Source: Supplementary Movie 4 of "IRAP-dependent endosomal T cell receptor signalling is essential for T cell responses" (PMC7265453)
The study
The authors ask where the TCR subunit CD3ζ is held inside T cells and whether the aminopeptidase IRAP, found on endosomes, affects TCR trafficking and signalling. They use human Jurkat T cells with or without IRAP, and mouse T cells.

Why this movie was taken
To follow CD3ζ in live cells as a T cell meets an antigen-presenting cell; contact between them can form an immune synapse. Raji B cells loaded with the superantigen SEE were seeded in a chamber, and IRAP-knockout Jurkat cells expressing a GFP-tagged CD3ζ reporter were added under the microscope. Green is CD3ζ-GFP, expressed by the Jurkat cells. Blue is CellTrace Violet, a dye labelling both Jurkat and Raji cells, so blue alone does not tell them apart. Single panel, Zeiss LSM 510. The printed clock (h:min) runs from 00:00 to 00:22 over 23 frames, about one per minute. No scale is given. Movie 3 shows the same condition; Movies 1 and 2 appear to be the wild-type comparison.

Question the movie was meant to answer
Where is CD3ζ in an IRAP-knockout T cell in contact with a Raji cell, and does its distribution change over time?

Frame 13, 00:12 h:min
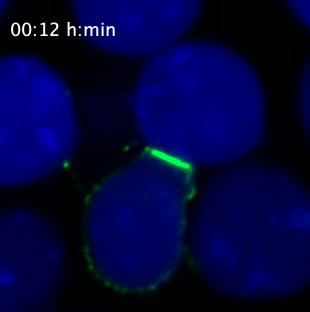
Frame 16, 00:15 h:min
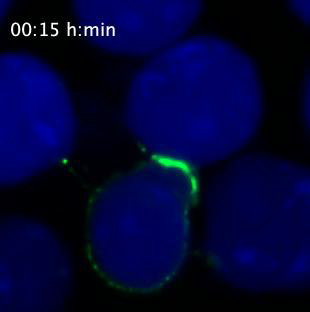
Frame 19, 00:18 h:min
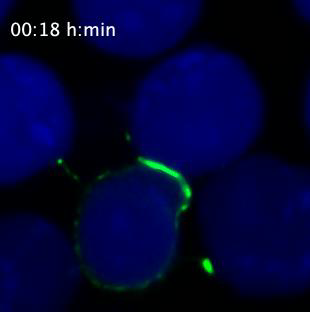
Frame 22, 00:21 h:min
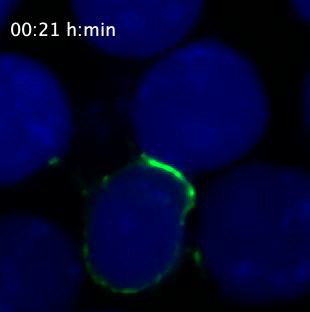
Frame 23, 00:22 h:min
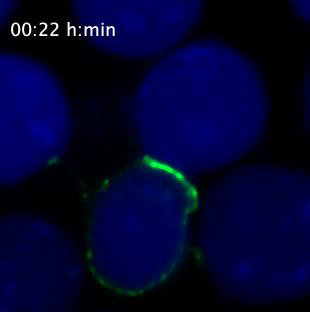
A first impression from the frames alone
CD3ζ-rich synaptic membrane extends onto a rim lobe that has no clear partner. The frames show a faint bulge at 00:11 that becomes a lobe with cytoplasm inside. By 00:14 its edge is nearly as bright as the synapse and continuous with it, and it curves away from the synaptic partner. CD3ζ drops sharply at the notch where the lobe meets the body. The notch flattens at 00:21 and sharpens again at 00:22. TCR enrichment normally follows ligand engagement, so dense CD3ζ on membrane facing a dark gap is unexplained. The lobe may carry already engaged or actin-held receptor out with it, the synapse may be spreading onto a thin unseen process, or a diffusion barrier may lie at the notch. Folded membrane could mimic the enrichment. The summed signal shows no lasting gain, which favours redistribution over new delivery.

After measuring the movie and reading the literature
Receptor-rich bulge grows beside a T cell's synapse
In one T cell, a bulge beside its contact with a partner cell became rich in a T cell receptor subunit within about three minutes while, in the single plane imaged, it faced an empty-looking gap; why is untested.

The tests that would settle this finding, a depth stack, a membrane dye and a phospho-reporter, cannot be run on these files. What follows is one event in one cell.

The central T cell already holds a bright CD3ζ plaque against its partner at the start. On its right flank a large neighbour touches and leaves several times, without CD3ζ enrichment, and stays away from frame 10. There a faint bulge shows at frame 12, a sharp lobe with dye-filled cytoplasm at 13, and by 15 its edge has gone from about 30 to 190 of 255. Up to 32 px of bright membrane faces a dark gap, against none in frames 8-12, while the membrane facing the partner keeps its length. The observation stands; the blue dye fades throughout, so display drift did not make it.

Some details change. In frames 13-14 the far end is brighter than the stretch next to the synapse; only frame 15 is continuous, and later a dimmer stretch returns. The notch is a steep step in frames 14, 15 and 18, but in 16-17 the signal declines gradually. Membrane beyond it also gains, though that rise began before the lobe. A tight barrier is therefore unlikely. Synapse pixels are clipped in every frame, so summed signal cannot separate redistribution from delivery.

What the lobe touches is unknown. In the plane it faces nothing labelled, but blue beside bright green is unreliable. A rim protrusion joined to the synapse out of plane is my first choice, a little under one half. Spill of mobile receptor comes next: published diffusion is fast enough and frames 16-17 fit it, while the early bright far end does not. A thin partner process is possible, since Movie 3 shows thin dim ones.

No sustained lobe appears in the three other movies. In Movie 3, one of two knockout contacts has a two-frame hook of dense CD3ζ facing black as that contact shrinks, which looks like peeling. None was seen at three wild-type contacts, but those T cells are undyed, so absence means little and nothing ties the lobe to IRAP.

The passages and figures opened do not describe it; the text calls the knockout synapse rather static. Actin protrusions at Jurkat-Raji contacts and CD3-rich scanning membranes are in print. This is most likely a single late case of a known kind.

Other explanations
1. Lateral spill of mobile or released synaptic CD3ζ, about 0.25. For: synapse integrated signal falls 2024 to 1502 (frames 12-23, confounded by clipping and bleaching); gradual decline along the lobe in frames 16-17; membrane beyond the notch gains; measured TCR diffusion 0.035-0.061 um2/s could cover a few micrometres in 1-3 min (size inferred, no scale). Against: far end brighter first in frames 13-14; steep step in frames 14, 15 and 18.
2. Peeling off the partner, about 0.1. For: Movie 3 hook. Against: in Movie 4 the partner-facing arc does not shorten and lobe membrane was dim first.
3. Thin partner or neighbour process, or acquired partner membrane, about 0.1. For: Movie 3 shows thin dim blue processes. Against: none resolved at this lobe, but blue within 5 px of bright green is corrupted, so this test is weak.
4. Folding or edge-on geometry, about 0.05. For: no membrane dye; lobe 3.0-4.4 times flank in integrated signal. Against: no extra width; sub-resolution folds stay possible.
5. Local vesicle delivery, about 0.03. No vesicles seen under the lobe; clipping prevents a budget.
6. True diffusion barrier at the notch, about 0.02. For: steep step in some frames. Against: absent in frames 16-17; membrane beyond gains.

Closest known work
Nearest, opened: PMC3890291 (passages). Same: live Jurkat on SEE-loaded Raji, lamellipodial protrusion at the contact. Differs: actin and COTL1; in the passages read, no CD3ζ density on a lobe off the partner.
PMC6255827 (passages): Jurkat-Raji with CD3ζ-mCherry; 'scanning membranes enriched in CD3 and actin'. Differs: early scanning membranes, PRL-1, not a late lobe at an established synapse.
PMC12936205 (passages): engaged TCR moves outward with actin waves within bilayer contacts; reported missing in Jurkat, so it speaks against that mechanism here.
PMC6128830 (passages): TCR-rich microvilli and shed particles; not a broad lobe.
PMC2593776 (passages): TCR diffusion values only.
PMC7614748, PMC6748831 (snippets only): TCR shed in ectosomes.
Left as new: a single example of dense CD3ζ on a late rim lobe with no visible partner in the plane.

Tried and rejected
Repeated frames: clock advances and frame sums all differ. Display drift: rejected, blue falls 98.7 to 48.4 while the lobe rises. Saturation as the maker of the lobe: rejected, it passes through unsaturated values; but saturation blocks a receptor budget. Resolved folding: no extra width. Peeling in Movie 4: not supported. Gap first opening just before the lobe: rejected, it had opened and closed before. Sharp notch throughout, and a smooth-gradient argument against diffusion: both weakened by frames 16-17. Wild-type comparison: not valid, T cells undyed. Left-rim bleaching control: box missed the membrane, dropped.

